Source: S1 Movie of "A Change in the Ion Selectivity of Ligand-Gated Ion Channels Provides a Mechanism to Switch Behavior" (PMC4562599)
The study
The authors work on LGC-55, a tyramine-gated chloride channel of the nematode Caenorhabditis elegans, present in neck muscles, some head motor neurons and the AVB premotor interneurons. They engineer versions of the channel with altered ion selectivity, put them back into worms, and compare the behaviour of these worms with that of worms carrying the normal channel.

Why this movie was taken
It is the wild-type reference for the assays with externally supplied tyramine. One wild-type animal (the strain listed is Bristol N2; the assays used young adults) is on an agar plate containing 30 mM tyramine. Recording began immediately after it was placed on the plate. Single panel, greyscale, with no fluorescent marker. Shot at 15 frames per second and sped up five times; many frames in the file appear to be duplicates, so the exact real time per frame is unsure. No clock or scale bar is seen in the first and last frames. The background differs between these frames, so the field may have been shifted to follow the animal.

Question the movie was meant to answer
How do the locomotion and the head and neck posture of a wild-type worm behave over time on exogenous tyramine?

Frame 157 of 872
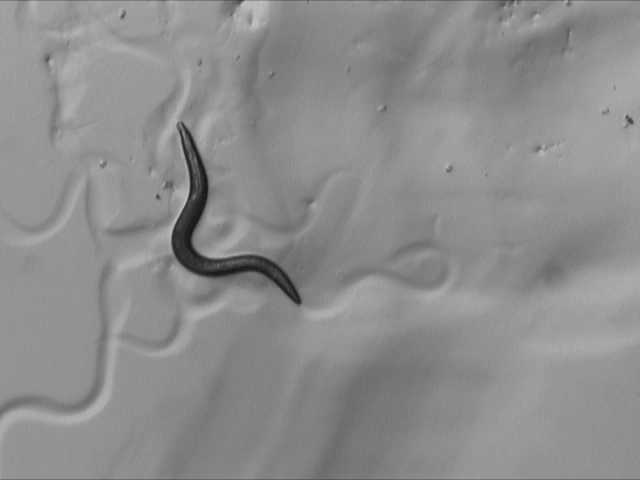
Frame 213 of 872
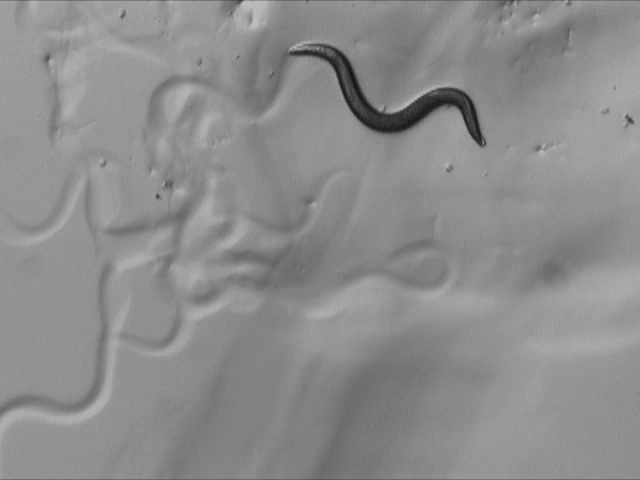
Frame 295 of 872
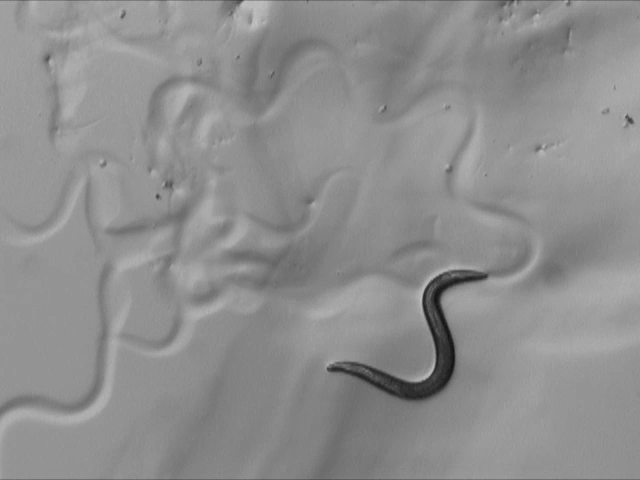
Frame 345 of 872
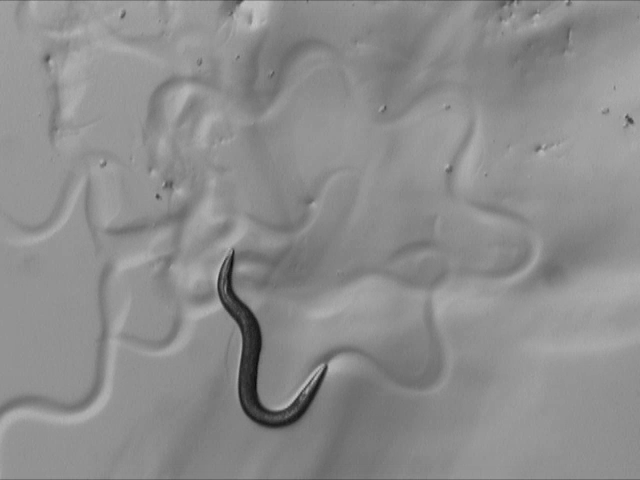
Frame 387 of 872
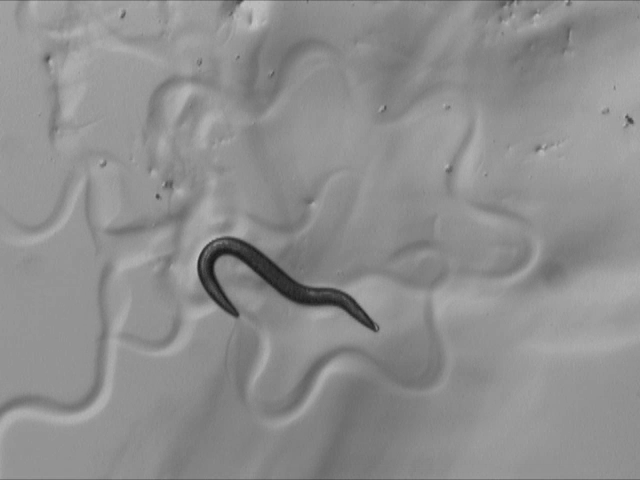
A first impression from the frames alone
The long reversal is a one-handed spiral: every deep bend is on the same body side as the early head fold. Seen in frames: the tail-first heading always rotates in the same sense. It runs away from the start, then a quarter turn further each time (about frames 150, 199, 249, 299, 345), again through 387, 423, 453 and about 490, and again through 521, 547 and 622. That is roughly two and three-quarter turns with no net turn the other way. The deep bends in frames 175, 249, 324, 373, 398, 473, 498, 547 and 622 are concave on one body side, and opposite bends are generally shallower. The head fold at frames 50-117 has the same concave side if the worm did not roll. The bend kept at immobility is also on this side. The notes report each change of heading but not the shared handedness, and note 10's 'deep bend to the opposite side' looks wrong for the hook at frame 398. Established: omega-like folds are usually ventral, and tyramine through SER-2 can reduce GABA release from VD neurons onto ventral muscle, deepening ventral bends. Inference: bath tyramine may impose a steady ventral bias that, during backward crawling, appears at the tail and makes the worm circle. The side is not identified here, and an ordinary individual bias or groove steering could look similar.

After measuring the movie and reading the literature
Backing worm on tyramine circles one way
One normal worm on tyramine backed up in repeated same-direction circles because the rear of its body bent more deeply on one side; whether that is its belly side and whether tyramine is the cause were not tested.

What cannot be settled comes first. The movie shows one worm and one long reversal. Its vulva could not be found, no ser-2 or GABA mutant is filmed on tyramine, and no second wild-type backward run on tyramine was available. So the body side and the drug's role are inferences.

What is seen is clear. The worm folds its head, unfolds, and crawls backward until paralysed; the leading end is the tail. Between frames 131 and 741 its body axis turns 1005 degrees, about 2.8 turns, in one sense, and the smoothed heading never turns back. At three quarters of the way to the tail, 13 of 13 bends toward the inside of the circle (6.9-11.4) are deeper than 13 of 13 outward bends (1.1-5.0). The head fold and the bend held at paralysis are on the same side. The first reader's 'every deep bend' is too strong: the two sides overlap in the front half, and in frames 373 and 399 the tail tip hooks the other way.

The favoured reading is a lasting ventral bias strengthened by tyramine. Mean curvature rises from 1.2 to 2.5 radians through frame 547. The only other worm filmed on a tyramine plate, a transgenic crawling forward, also circles one way, with an offset of 4.0-4.7 radians; an egg appears on its concave side near mid-body, so that side is probably ventral.

Several measurements weaken this. The offset was already present before the reversal, at 1.1 radians. One drug-free worm shows a weak offset of the same sense while reversing, 0.67 radians, and an opposite one of 1.13 in a short window before touch. An individual bias therefore remains possible.

The mechanism proposed is largely published. Donnelly and colleagues, the nearest paper I opened, showed that tyramine through SER-2 reduces GABA release onto ventral muscle and that worms lacking VD neurons circle ventrally; GABA-null worms, however, show no bias. The passages I read do not measure bend side during tyramine-driven backing. The source paper plots this very track in Fig 5A but discusses only distance and direction. Fig 2A, stills on tyramine, was not opened, nor was the 2009 LGC-55 paper.

I score it as a new case of a known kind. The decisive test is bend side in many worms, wild type against ser-2, with and without tyramine, with the vulva in view.

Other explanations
1) Individual turning bias, or an ordinary ventral bias of reversals, unrelated to the drug (about 35%). For: one animal; bias already present in forward crawling; weak same-sense offset in S3. Against: the S1 reversal offset is about three times that in S3 and rises from 1.22 to 2.47 over frames 131-547. Not excluded.
2) Tyramine acting by another route (about 10%), such as head motor neurons, AVB or RME. For: LGC-55 acts in head motor neurons and AVB. Against: the S1 asymmetry is largest in the rear body, and S2, with LGC-55 made excitatory, also circles one way. Untested.
3) Groove steering or an uneven plate (about 5%). For: the worm crosses old tracks. Against: the same body side is deeper in 13 of 13 rear bends, at all headings and on fresh as well as grooved agar.
4) Segmentation error, drift or head-tail swap: rejected. Body length stays near 270 px outside self-contact frames, and chord and tangent rotations agree.

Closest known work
Nearest opened: PMC3614513 (Donnelly 2013; read in parts). Same: wild-type worms on 30 mM tyramine back up, then immobilise; SER-2 in VD neurons reduces GABA release onto ventral muscle; VD-ablated worms show deeper ventral than dorsal bends and circle ventrally. Differs: that circling is forward and after ablation; the passages read do not measure turning or bend side during tyramine-driven backing. Left as new: one-way circling with a rear-weighted bend asymmetry in 1 wild-type backward run on tyramine.
PMC6062986 (read in parts): tyramine lowers RME calcium through SER-2 in reversals and omega turns, allowing deep head bends; no circling on exogenous tyramine found in the passages read.
PMC4562599 (source, read in parts): track plotted, side not discussed.
PMC5030097 (listing only): omega and delta turns; not opened.
The 2009 LGC-55 paper was not available under the id tried (PMC2804440); this is a gap.

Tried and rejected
A first midline overlay had swapped axes; corrected in a check. Width and intensity profiles suggested the leading end could be the head; rejected after averaging the paralysed frames and checking Fig 5A. Vulva search by edge profile in S1: the body edge is 1.4 px further out on the + side at 0.54-0.56, but 1.0-1.7 px also at 0.70-0.80, so it does not locate the vulva. S3 midlines after the omega turn swapped head and tail, so post-turn signs were not used; frames with the hair in view were excluded. S4 was not measured. S2 labels in a check run tail to head, so its signs were flipped.

